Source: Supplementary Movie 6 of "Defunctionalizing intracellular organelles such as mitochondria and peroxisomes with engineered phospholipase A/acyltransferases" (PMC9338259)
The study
The authors build a tool that uses rapamycin to bring a truncated phospholipase A/acyltransferase (PLAAT3, version "18TM") from the cytosol to the surface of a chosen organelle in living cells, and test what this does to the organelle. Rapamycin makes an FKBP-tagged protein bind an FRB-tagged anchor.

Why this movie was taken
It is the control with the lipase-dead enzyme (18TM-LD, active-site mutation C113S), paired with a movie using active 18TM. Live COS-7 cells express YFP-FKBP-18TM-LD (channel not shown), Su9-CFP (a soluble marker of the mitochondrial matrix) and mCherry-FRB-MoA (the anchor on the mitochondrial outer membrane). Cells were filmed before and after 100 nM rapamycin; the time of addition is not stated for this movie. Left panel: Su9-CFP (cyan). Middle: mCherry-FRB-MoA (red). Right: merge, with a clock in minutes. Fluorescence microscopy, 121 frames about 1 min apart, clock 0.6 to 121.1 min. Scale bar 10 µm.

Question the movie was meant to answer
What happens over time to the matrix marker signal and to mitochondrial shape when the lipase-dead enzyme is used?

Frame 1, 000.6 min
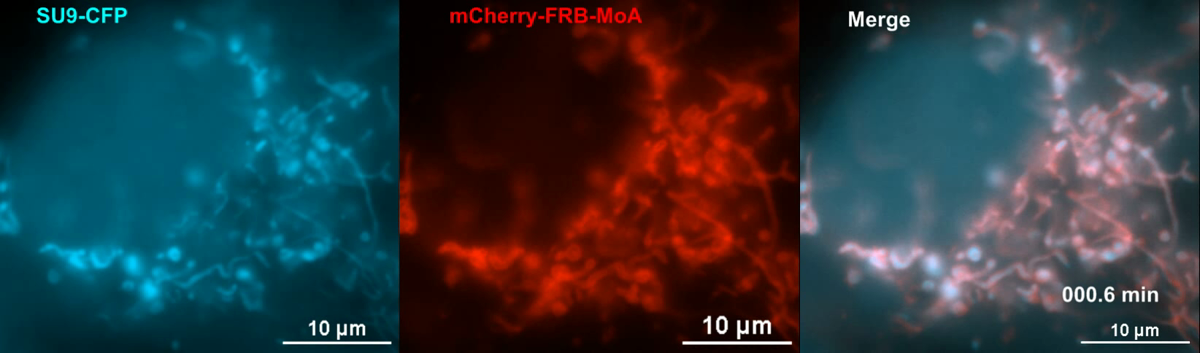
The mitochondria of this COS-7 cell start the movie intact, with matrix protein held inside the outer membrane. Su9-CFP carries a presequence that draws it into the matrix, an import step that needs inner-membrane potential; mCherry-FRB-MoA sits in the outer membrane through a tail anchor. The two markers follow the same organelles, as expected if the matrix is still enclosed. Mitochondria crowd around a large mitochondria-free region, probably the nucleus, as a mixture of thin tubules, curved loops and rounded bodies, some of them strongly loaded with Su9-CFP. This mixture reflects the balance of fusion, fission and transport, perhaps shifted by expression of the constructs, so rounded forms already present cannot later be blamed on the enzyme.

The probable nucleus also gives diffuse signal in the CFP channel while mCherry is dark there; this could be unimported Su9-CFP or bleed-through from the soluble YFP fusion, so it does not by itself show leakage.

Rapamycin should bring 18TM-LD onto the outer membrane. Active PLAAT3 cleaves acyl chains from phospholipids, which could breach membranes; C113S removes that catalysis. The control therefore asks whether recruitment, the drug or two hours of imaging alone releases matrix protein or reshapes mitochondria.

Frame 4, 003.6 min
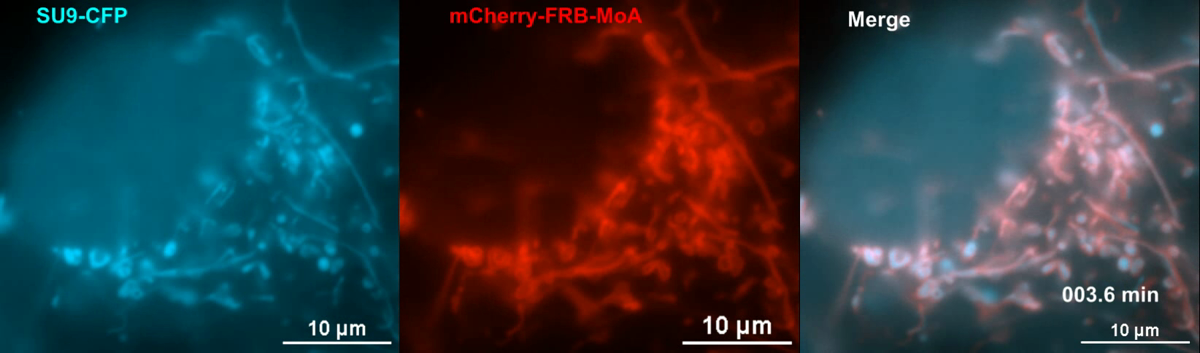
The mitochondria are being moved and reshaped within minutes while still holding their matrix protein. Thin tubules carrying both markers now extend along the cell periphery beyond the upper part of the cluster, where few lay at the start, and a long tubule or bundle has straightened along the cluster's lower edge. Such speed fits motor-driven transport, mostly along microtubules in mammalian cells. Fusion may add to the length, but at one-minute spacing overlap or a shift in focus could look the same.

Rounded bodies persist beside these tubules. In some, mCherry-FRB-MoA outlines a rim around matrix signal, as an outer membrane enclosing Su9-CFP should. One body near the periphery is rich in Su9-CFP but poor in anchor; it may carry little anchor, or have moved between channel exposures.

Diffuse CFP over the probable nucleus has not clearly risen, so nothing suggests matrix release. Whether rapamycin is present yet cannot be told, since the enzyme channel is not shown.

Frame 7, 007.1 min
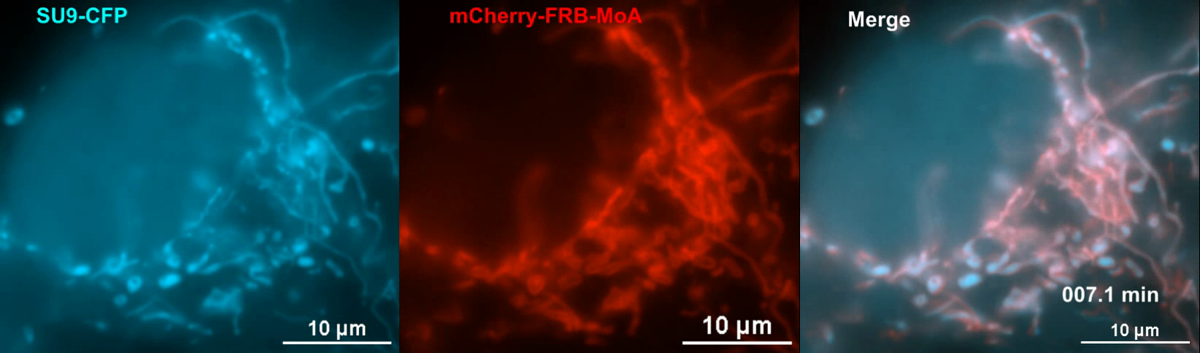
The mitochondrial network keeps remodelling in both directions without losing its matrix protein. The long tubule or bundle along the cluster's lower edge was short-lived: within about a minute its nuclear end gave way to short rods and ovals, while its outer half bent into a hooked tubule that still lies there at 7 min. Meanwhile a slender strand came together along the upper edge of the probable nucleus, and the main cluster now contains more extended, closely packed tubules. Fission probably contributes to the first change, and transport or fusion to the second, but bending out of focus could mimic either.

In the upper strand, Su9-CFP is concentrated in beads while mCherry-FRB-MoA runs more continuously. The matrix may be constricted into segments inside a continuous outer membrane, or small mitochondria may simply lie end to end.

The ovals near the lower edge remain rich in Su9-CFP, and diffuse CFP over the probable nucleus has not clearly risen, so rearrangement this fast does not in itself mean membrane damage.

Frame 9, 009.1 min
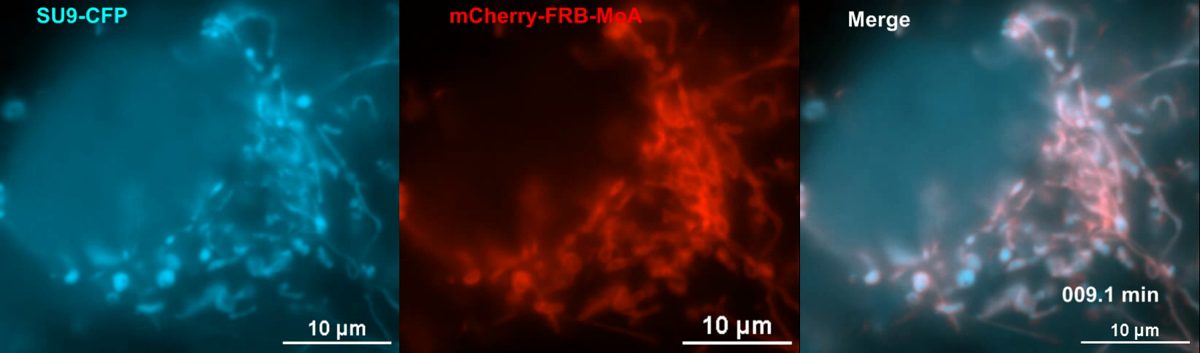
The mitochondria continue to break up, gather and move while keeping their matrix protein. The beaded strand beside the upper edge of the probable nucleus has separated into short pieces with gaps in both Su9-CFP and mCherry-FRB-MoA. Its outer membrane therefore no longer looks continuous: fission may have completed at the constrictions, or small mitochondria lying end to end may have drifted apart. The main cluster's looping tubules have drawn into a narrower, denser band along its outer side, more likely by transport and bending than by a change in total mitochondrial content.

A round body rich in Su9-CFP but poor in anchor remains recognisable in successive frames and appears to have moved to the cluster's edge. If it is the same one, low anchor loading explains it better than movement between exposures, and rapamycin would recruit less enzyme there.

Rounded bodies near the lower edge stay full, and CFP over the probable nucleus is unchanged, so there is still no sign of matrix release.

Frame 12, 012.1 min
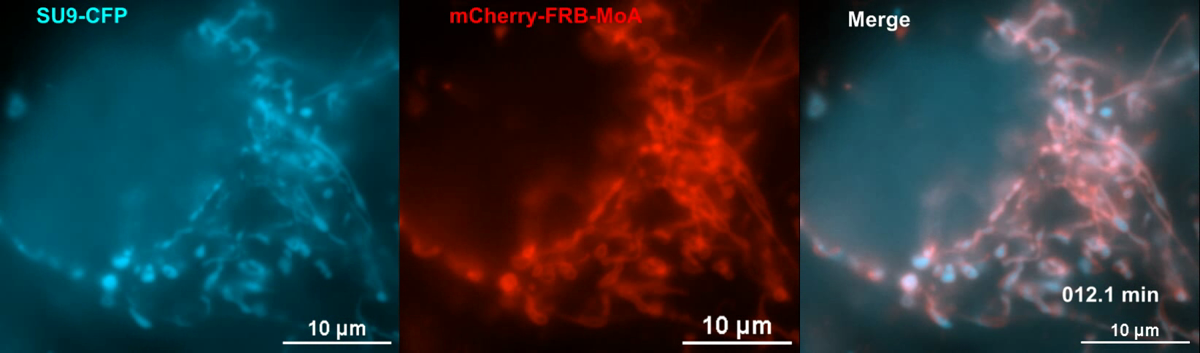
The mitochondria spread back out of their dense band while still keeping their matrix protein, so the earlier crowding was reversible. Over three minutes the packed outer side of the main cluster loosened into an open mesh around a mitochondria-poor gap, and long tubules now run nearly straight from it toward the periphery. Straightening like this suggests pulling along microtubules, though fusion may add length.

Short rods beside the lower edge of the probable nucleus became an aligned strand, with beaded Su9-CFP and more continuous mCherry-FRB-MoA. They may have joined or simply lined up. Farther along that edge, a row of small mitochondria became distinct within the last minute where the signal had been blurred, so a focus shift is more likely than sudden fission.

The anchor-poor body stays recognisable at the cluster's edge throughout, which strengthens the case for low anchor loading. Diffuse CFP over the probable nucleus has not risen, so no matrix release is evident.

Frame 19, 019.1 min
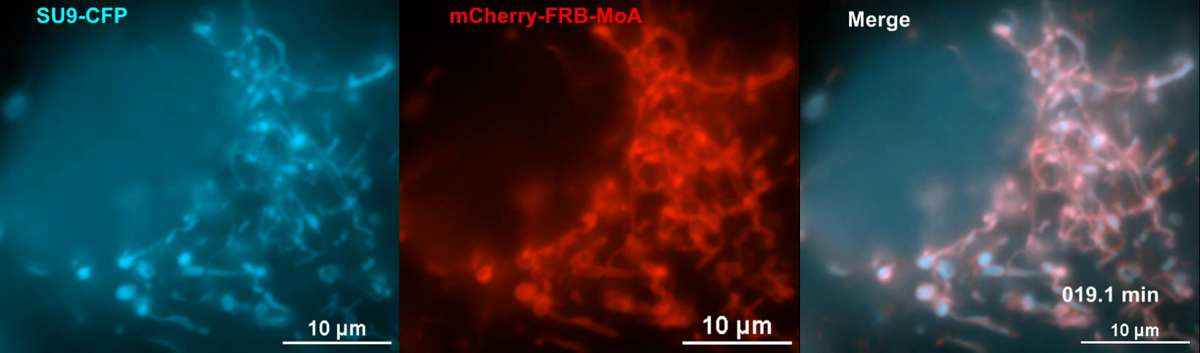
The mitochondria give up their straight, stretched layout for a kinked, branched-looking mesh, and they still keep their matrix protein. The long tubules running from the main cluster toward the periphery were taut at first. They broke up or slackened over the next few minutes, and by 17 to 19 minutes mCherry-FRB-MoA outlines short angular tubules and closed loops there. Loss of microtubule pulling together with fission and new fusion could produce this, though crossing tubules can pass for branches. The mitochondria-poor gap has been partly filled by this mesh.

The aligned strand along the probable nucleus's lower edge outlasts this change. mCherry-FRB-MoA stays nearly continuous along it to 19 min, while Su9-CFP gathers into beads by 14 to 15 min and is partly drawn out again by 19. A matrix pinched and released inside a persisting outer membrane would fit, as reported for neuronal mitochondria (PMC5472732), though small mitochondria lying end to end remain possible.

Near the upper periphery, a thicker curved tubule rich in Su9-CFP appeared by 17 minutes where thin tubules had lain, probably by transport. Rounded bodies below remain filled within anchor-labelled rims, and CFP over the probable nucleus has not risen, so remodelling still proceeds without evident matrix release.

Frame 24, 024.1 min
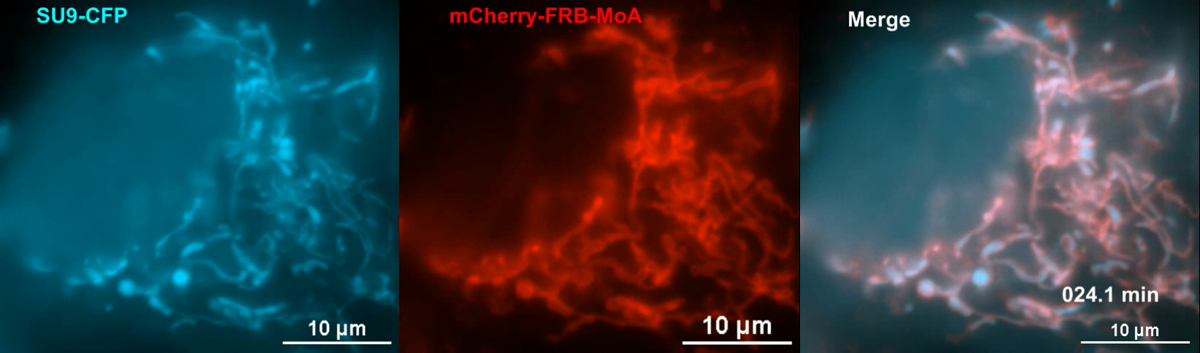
The mitochondria are loosening from one dense mesh into separate groups, and they still hold their matrix protein. The kinked network survived for about two minutes. Its upper part then gathered into compact knots beside the probable nucleus, with nearly straight tubules reaching the upper periphery by 24 minutes, while its lower part opened into thin, winding tubules. A fine strand labelled by mCherry-FRB-MoA trails from the knots, as if the organelle were being drawn out while the groups moved apart. Motor pulling with some fission could produce this, but focus may contribute.

Near the lower edge, curved tubules now lie where rounded bodies were common, so rounding is probably not a fixed endpoint here; elongation, fusion or replacement by transport are all possible. One round body remains rich in Su9-CFP but poor in anchor, so low loading may not be unique to the body followed earlier.

CFP over the probable nucleus has not clearly risen, so matrix release is still not evident.

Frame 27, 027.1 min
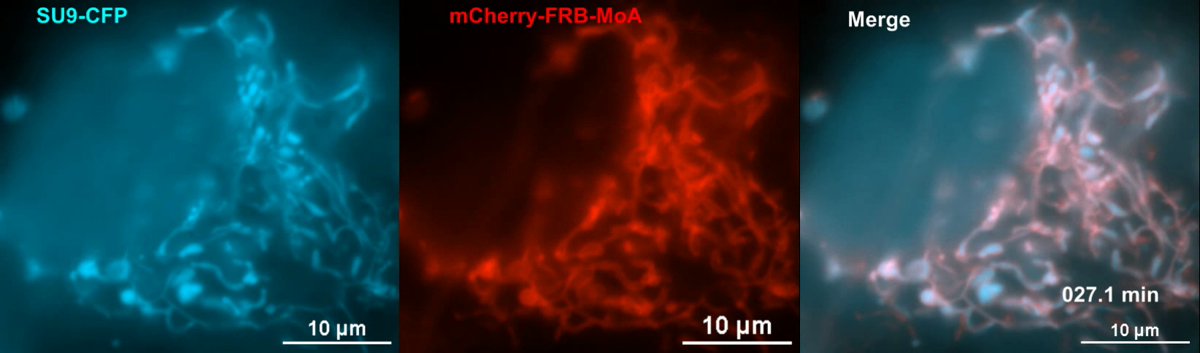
The mitochondria draw back into one connected-looking mesh, so their separation into groups at 24 minutes was temporary, and they still hold their matrix protein. The knots beside the probable nucleus loosened first. By 27 minutes long tubules labelled by mCherry-FRB-MoA run obliquely from them through the lower mesh toward the periphery. Transport along shared microtubule tracks could align them, with fusion possibly joining them. A three-way junction near the outer periphery at 25 minutes is still recognisable a minute later, which favours a true branch over a chance crossing.

The straight tubules reaching the upper periphery bent and acquired a hooked end by 26 minutes, as if tension had slackened. Near the lower edge, the round anchor-poor body became irregular while remaining rich in Su9-CFP, so it changed shape without evident emptying. Another anchor-poor body persists in the knots. CFP over the probable nucleus shows no clear rise, giving no sign of matrix release.

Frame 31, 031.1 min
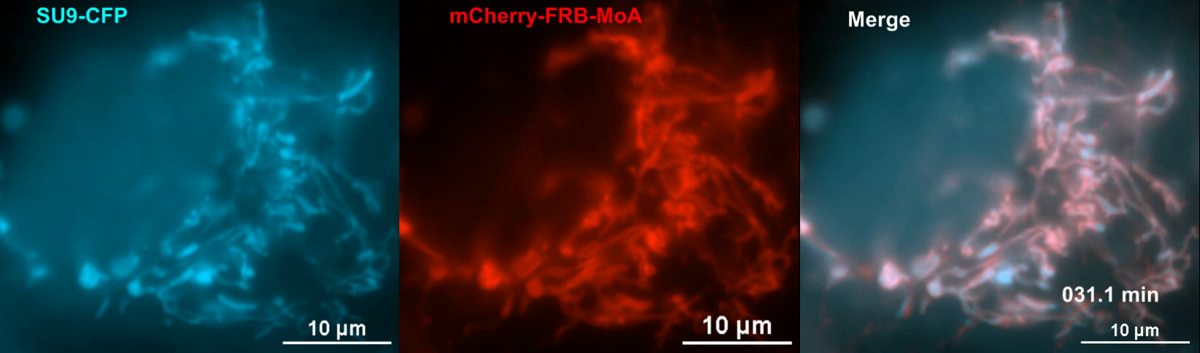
The mitochondria split their lower mesh into a compact inner group and a set of long outer tubules, while keeping their matrix protein. Two strands labelled by mCherry-FRB-MoA bridge the sides at 29 minutes; one is gone a minute later and the other has thinned to a thread that no longer clearly spans the space at 31, as the space opens. The inner mitochondria bunch together, and the outer tubules stay extended in an arc toward the periphery. Opposing inward and outward transport could separate them this way, stretching the bridges until fission or detachment breaks them, though they may have slipped out of focus.

Near the upper periphery the opposite happens: a thin strand carrying both markers bows between the knots and the hooked tubule at 30 minutes and is nearly straight at 31, suggesting that tension has returned. Whether it is fused at both ends is unresolved.

The anchor-poor body near the lower edge remains rich in Su9-CFP, so its earlier irregular shape did not precede emptying. CFP over the probable nucleus has not risen, again giving no sign of matrix release.

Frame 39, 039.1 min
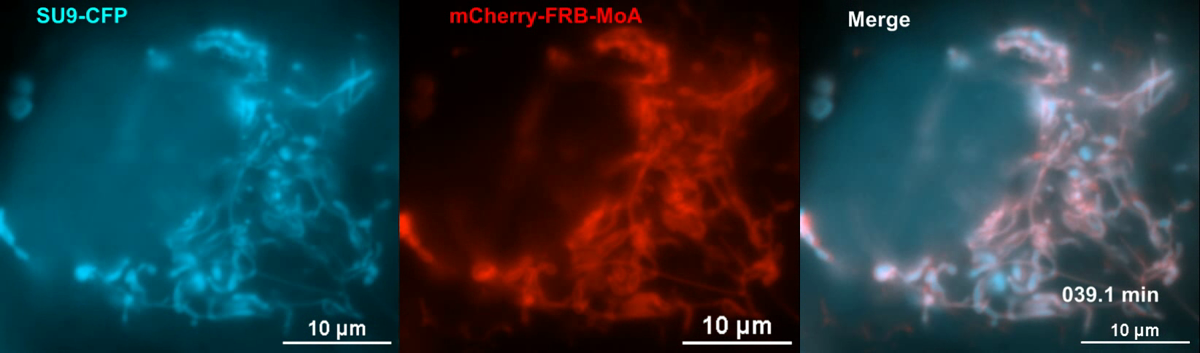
The mitochondria re-bridge the space that opened at 31 minutes, so that split was also temporary, and they still hold their matrix protein. By 36 minutes a thin, nearly straight tubule labelled by mCherry-FRB-MoA leaves the inner group's lower knot. It stays recognisable and by 39 minutes reaches the outer arc. Motor-driven extension along a microtubule fits this, but contact with the arc does not prove fusion.

On the nuclear side, a curved tubule linking the upper and lower parts of the inner group persists throughout while its neighbours rearrange, so some stretches are much more stable than others. At the cluster's upper end, the upright strand has folded into a thick arch by 38 to 39 minutes, probably by bending or sliding.

The anchor-poor body near the lower edge remains filled, and similar Su9-CFP-rich spots stand out in the upper inner group from about 34 minutes. CFP over the probable nucleus has not clearly risen, so neither matrix release nor general fragmentation is evident.

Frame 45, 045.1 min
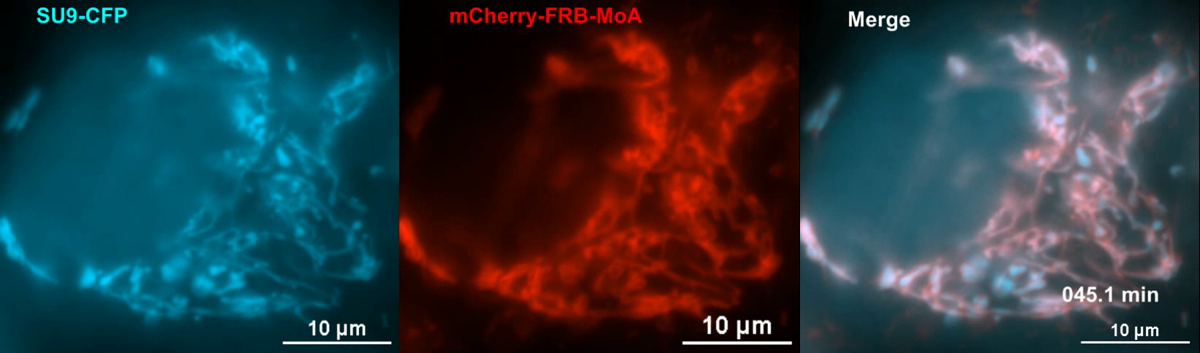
The mitochondria strengthen the connection between their inner and outer groups while still holding their matrix protein. At 40 minutes a short, thick branch labelled by mCherry-FRB-MoA projects outward from the lower end of the stable tubule on the nuclear side. It reaches toward the outer knot over the next minutes, and by 45 minutes a band arches from the inner group to the outer arc. Transport along a microtubule with fusion could build this, though overlapping tubules could look continuous. The stable tubule itself persists but thins, as if stretched, and a closed loop beside it also lasts throughout.

Across the probable nucleus, an isolated pair of rounded bodies becomes an elongated form by 42 minutes, looks round again at 43, and is a rod at 45. Curling and uncurling, or turning in depth, explains this better than irreversible swelling.

The Su9-CFP-rich, anchor-poor bodies remain filled, and CFP over the probable nucleus has not clearly risen, so there is still no sign of matrix release.

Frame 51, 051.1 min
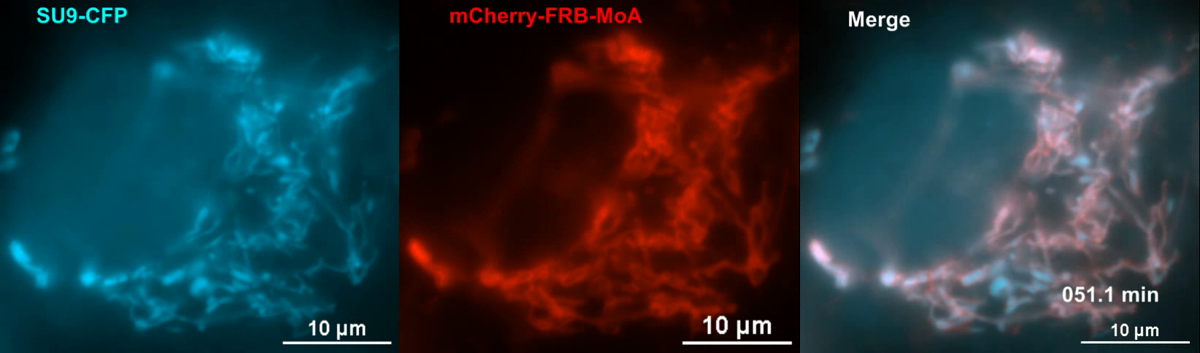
The mitochondria lose the long-lived link between their upper and lower inner groups, while their matrix protein stays in place. The curved tubule on the nuclear side, traceable since 31 minutes, bows as a fine thread at 46 to 48 minutes and is gone by 49, and the gap it crossed stays open to 51. Fission or detachment of a stretched tubule would fit, though it may have left focus.

The outer arc also thins into a few tubules converging on one long-lived node at the outer lower corner. At 47 to 48 minutes fine, nearly straight strands labelled by mCherry-FRB-MoA project from its vicinity toward the upper periphery, then bend, shorten or drop out of focus. Motor-driven pulling of thin tubules could produce such brief projections. By 50 to 51 minutes an open space separates the outer knot from the node, spanned above by an oblique tubule, so the wider connection seen at 45 minutes was largely temporary.

Across the probable nucleus, the isolated rod becomes two rounded bodies again, supporting reversible curling or turning. Su9-CFP-rich, anchor-poor bodies remain near the lower edge, and CFP over the probable nucleus shows no clear rise, so matrix release is still not evident.

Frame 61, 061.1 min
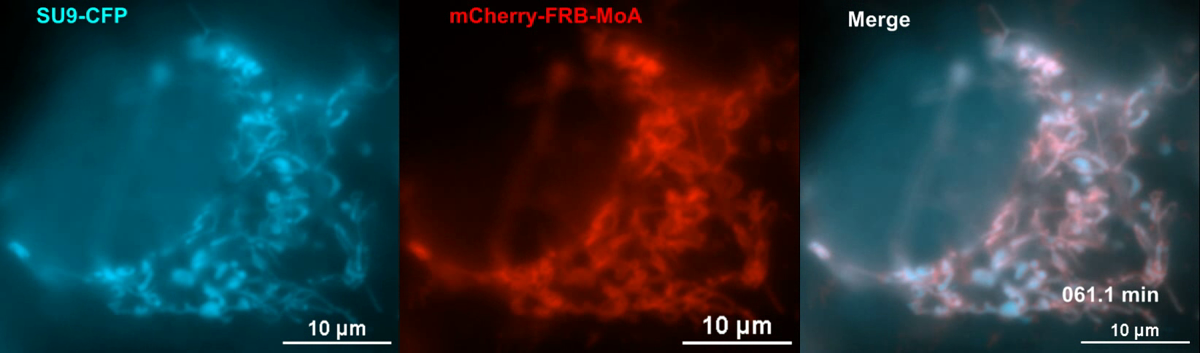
The mitochondria near the lower edge shift back toward short, thick forms while still holding their matrix protein. Thin curved tubules there at 51 minutes form a crowded weave, and by 61 minutes many are ovals or short rods rich in Su9-CFP. Fission with shortening probably contributes, though sharper focus may exaggerate the change. Because similar forms were present at the start and have come and gone since, this is not yet evidence of a drug effect.

Remodelling elsewhere runs the other way. Along the lower edge of the probable nucleus, a thin strand reaches between the isolated mitochondrion and the main cluster from about 53 minutes, carries both markers by 55, and is sharp to 60 before turning hazy at 61. Tubule extension and perhaps fusion would fit. From 58 minutes a fine, straight strand labelled by mCherry-FRB-MoA also spans the upper and lower outer mesh. The outer corner node persists, but the tubules above it shorten and curl by 61 minutes.

Diffuse CFP over the probable nucleus has not clearly risen, so the rounding occurs without evident matrix release.

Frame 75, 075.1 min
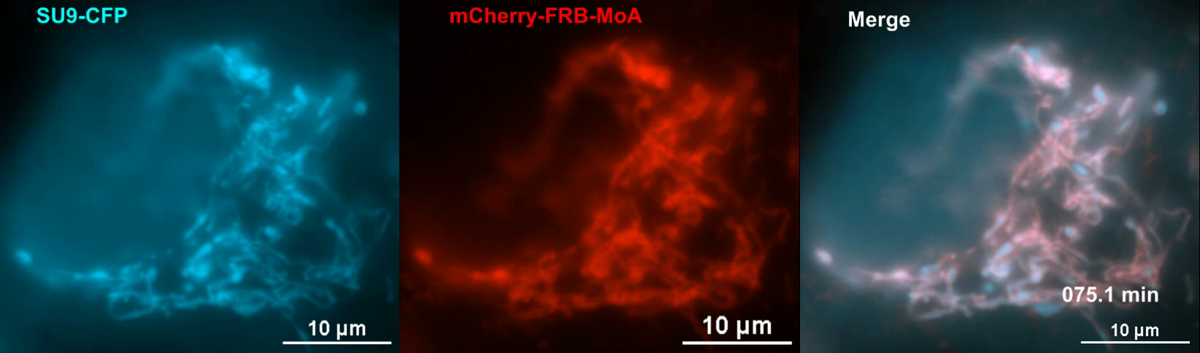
The mitochondria near the lower edge recover from the rounding noted at 61 minutes while still holding their matrix protein. Su9-CFP-rich ovals give way to curved tubules and a loop by 66 to 68 minutes, and thin tubules dominate there by 75, although some short bodies persist. Elongation, fusion or replacement by transport could each explain this, and it argues against progressive swelling.

Between the upper and lower inner groups, fine strands labelled by mCherry-FRB-MoA appear at 68 minutes, multiply by 73 and are mostly gone by 75, when a curved tubule on the nuclear side spans the gap instead. Motors probably draw out such thin tubules briefly, while the compact outer knot persists. The outer corner's upright tubules splay and then lie flatter from 70 minutes, so its node is less fixed than I suggested.

A blurred strand over the probable nucleus shortens into a thick arch, perhaps by retraction or a change in depth. The strand to the isolated mitochondrion lasts, making a stable connection likelier. CFP over the probable nucleus has not risen, so matrix release is still not evident.

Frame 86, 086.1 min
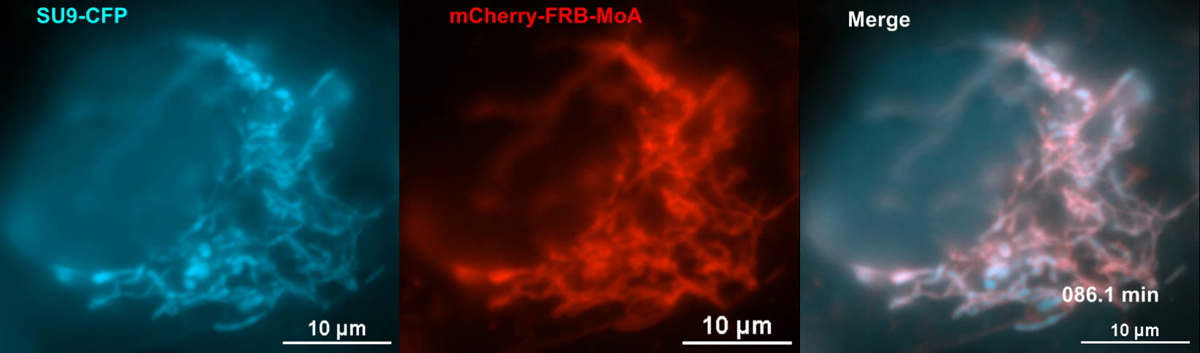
The mitochondria lose a link that had only just formed, but mostly extend, and they still keep their matrix protein. The curved tubule that had come to span the upper and lower inner groups parts by 77 minutes, leaving a hooked end on the upper group. A fine, beaded strand labelled by mCherry-FRB-MoA spans the gap again by 86 minutes. Fission followed by renewed extension could do this, though contact does not prove fusion.

The isolated mitochondrion stays bright until 79 minutes, dims at 80 and is a broad haze in both markers from 81 onward, still near the same place and joined by a hazy arc to the cluster. It has therefore more likely moved out of focus than been pulled in. Su9-CFP-rich rods stand at the nearer end of the cluster by 84 to 86.

Elsewhere extension dominates: a long tubule carrying both markers projects below the cluster from about 79 minutes, short bodies near the upper periphery give way to longer tubules, and angular, thin tubules fill much of the outer corner's open space. Su9-CFP-rich, anchor-poor bodies persist near the lower edge, and CFP over the probable nucleus has not risen, so neither progressive fragmentation nor matrix release is evident.

